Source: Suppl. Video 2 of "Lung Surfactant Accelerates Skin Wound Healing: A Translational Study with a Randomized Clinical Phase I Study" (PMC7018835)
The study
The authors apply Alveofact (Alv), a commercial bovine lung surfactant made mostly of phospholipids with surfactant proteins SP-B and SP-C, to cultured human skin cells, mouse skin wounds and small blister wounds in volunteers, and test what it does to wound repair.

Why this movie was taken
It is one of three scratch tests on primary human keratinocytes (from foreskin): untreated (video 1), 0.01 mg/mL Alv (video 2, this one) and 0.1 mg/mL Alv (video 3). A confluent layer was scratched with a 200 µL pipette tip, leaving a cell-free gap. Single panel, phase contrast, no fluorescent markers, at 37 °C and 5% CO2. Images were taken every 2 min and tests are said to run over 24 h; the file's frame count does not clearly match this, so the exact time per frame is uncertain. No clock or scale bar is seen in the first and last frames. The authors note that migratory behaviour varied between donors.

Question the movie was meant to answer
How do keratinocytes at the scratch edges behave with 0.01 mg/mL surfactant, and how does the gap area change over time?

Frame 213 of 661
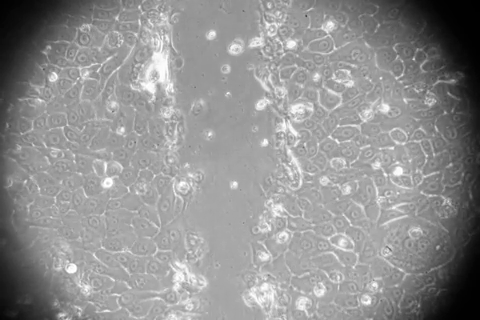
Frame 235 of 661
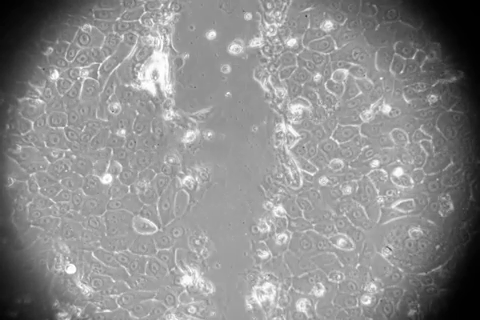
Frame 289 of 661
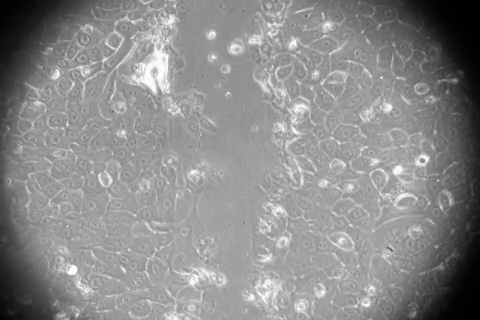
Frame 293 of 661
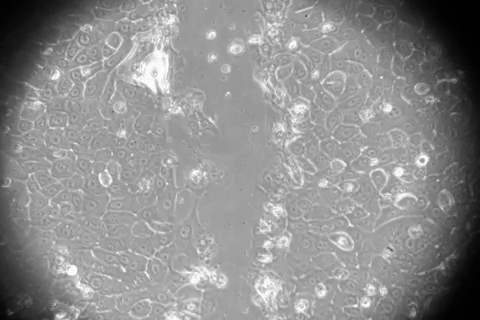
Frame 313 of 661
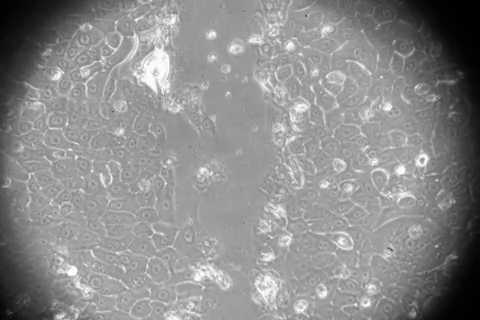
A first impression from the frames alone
A leading clump outruns its sheet, stays tied by one strand, then the strand snaps and the front does not recover. Seen: the left front sends a bright clump and flat cells into the wound. Smooth openings grow behind them (213-303) until one strand links the clump to a cell below (313-315). The strand breaks between 319 and 321, its stump shortens within a few frames, and the gap at this level is bare again by 340 and stays so to 661. Inference: pull from both ends exceeded what a thin, poorly attached link could bear, so this front failed by rupture rather than by lack of protrusion. Why a torn front does not re-advance in the next 340 frames is unexplained.

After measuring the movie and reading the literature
Leading skin cells tear away from their sheet
In one scratched layer of human skin cells, a leading group moved ahead of its sheet as holes opened behind it, its last tether snapped and shrank back, and the bared edge did not move forward again, for reasons the movie cannot settle.

First the limits. This is one clearly snapped tether in one leading group, in 1 of 3 movies; no force, adhesion or surface marker exists, so cause and mechanism are untested.

The observation itself holds. On the left wound edge a bright clump with flat cells moves into the scratch while smooth, concave-edged openings grow behind it. Frames 213-345 are continuous and free of drift. There are two breaks: the arc joining clump to sheet goes between 305 and 307, and the remaining Y-shaped strand breaks between 319 and 321. The stump shortens from about y 202 to 223 in six frames, slowing, and the nucleus below, still for 20 frames, moves 7 px away by 333. A released tense link would do this; active withdrawal of a tail looks similar. The clump shows no clear jump, which neither helps nor excludes tension.

The bared edge returns to about the scratch line (209 at frame 301, 180 at 311, 174 at 661) and stays there. Since most of that change precedes the last break, the snap is the end of the failure, not its start. Of three leading groups on this edge, two left it and the lower one stayed attached and reached the other side. The upper group also left a bare edge, with no resolved snap, but it adjoins the clump and is a weak control.

Why the edge stays back is open. Movement behind the wound in this movie had already fallen before the rupture and stayed low (left 1.05 to 0.28 px per 16 frames), which makes fading motility my leading idea. Several results count against it as the whole story: only 4 of 6 regions across the movies slow clearly, the untreated gap kept closing after frame 301, the clump kept crawling, and the right edge near y=200 still advanced. Scratch damage and local edge contraction remain possible.

The other movies show no snapped tether in sampled frames; the untreated one keeps a concave rim whole to its end. One field per dose cannot link rupture to surfactant.

The paper plots gap area and, in the passages and figures opened, does not mention the event. Its 0.01 curve falls to about 0.2, whereas this field stays above about 0.47. Local retraction of keratinocyte scratch edges (PMC8577841) and bridges behind leaders (PMC8918985) are known. What is left is one clear example of known behaviours together, and a reminder that gap area can grow again.

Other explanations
1. Active withdrawal of a cell tail rather than a passive snap (about 25%). For: several frames long, with a bulb at the tip. Against: the lower cell moves away only afterwards. The movie cannot fully split the two.
2. A thin lamella still spans the openings (about 10%). For: small compressed movie, no membrane dye, and the texture test inside the oval was inconclusive. Against: sharp concave rims, near bare-dish texture later, edge at the scratch line.
3. A drifting particle broke the strand (about 5%). For: particles lie close at 321 and 323. Against: particles cross throughout, and none is seen on the first arc at 305.
4. For non-recovery, surface damage or matrix loss from the scratch (about 25%). For: a faint fixed line at x~187, edge resting near the scratch line. Against: this front had crossed it, the clump crosses the whole gap, and at y120-150 the edge ends behind its starting place.
5. For non-recovery, local contraction of the edge such as PIEZO1-linked retraction (about 20%, no marker).
6. A lasting effect of the tear itself (about 10%). Against: the band above also stayed back with no resolved snap, though it adjoins the clump and left its edge at about frames 281-301, so it is not an independent control.
7. Surfactant effect: one field per dose, cannot be judged.

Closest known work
Nearest opened: PMC8577841 (passages). Same: keratinocyte scratch edges that retract locally, sometimes for hours. Differs: mouse cells; no runaway group or snapped tether in the passages read.
PMC8918985 (passages): fish keratocyte sheets with poorly attached followers bridging leaders and far followers, with concave edges. Differs: no rupture in the passages read.
PMC4309897 (passages): HaCaT sheets closing non-adhesive gaps under actin tension; lists movies of blebbistatin opening and laser ablation. Differs: engineered substrate, imposed cuts.
PMC8230121 (passages): keratinocyte wound retraction during infection.
Abstract openings only: PMC11525174 (monolayer rupture strength), PMC12410839 (groups rupturing from a cancer invasion front).
Left as new: one filmed example of a leading human keratinocyte group losing its tethers in a scratch wound.

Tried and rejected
Splice or drift as the cause of the break: rejected for 213-345. Frame-similarity as proof of slowing in all three movies: it can follow brightness and contrast, so I repeated it with contrast-normalised block shifts, which support slowing in only 4 of 6 regions. The clump's sideways speed as a recoil test: fell from 0.38 to 0.23 px/frame, but its outline changes at 315 and 325, so unused. Texture inside the oval as proof of bare dish: inconclusive. The upper group as a strand-free control: it adjoins the clump and thin tips near it are not resolved, so it is weak. The gap outline follows the visible edge on overlays, but counts floating cells and debris as cells.

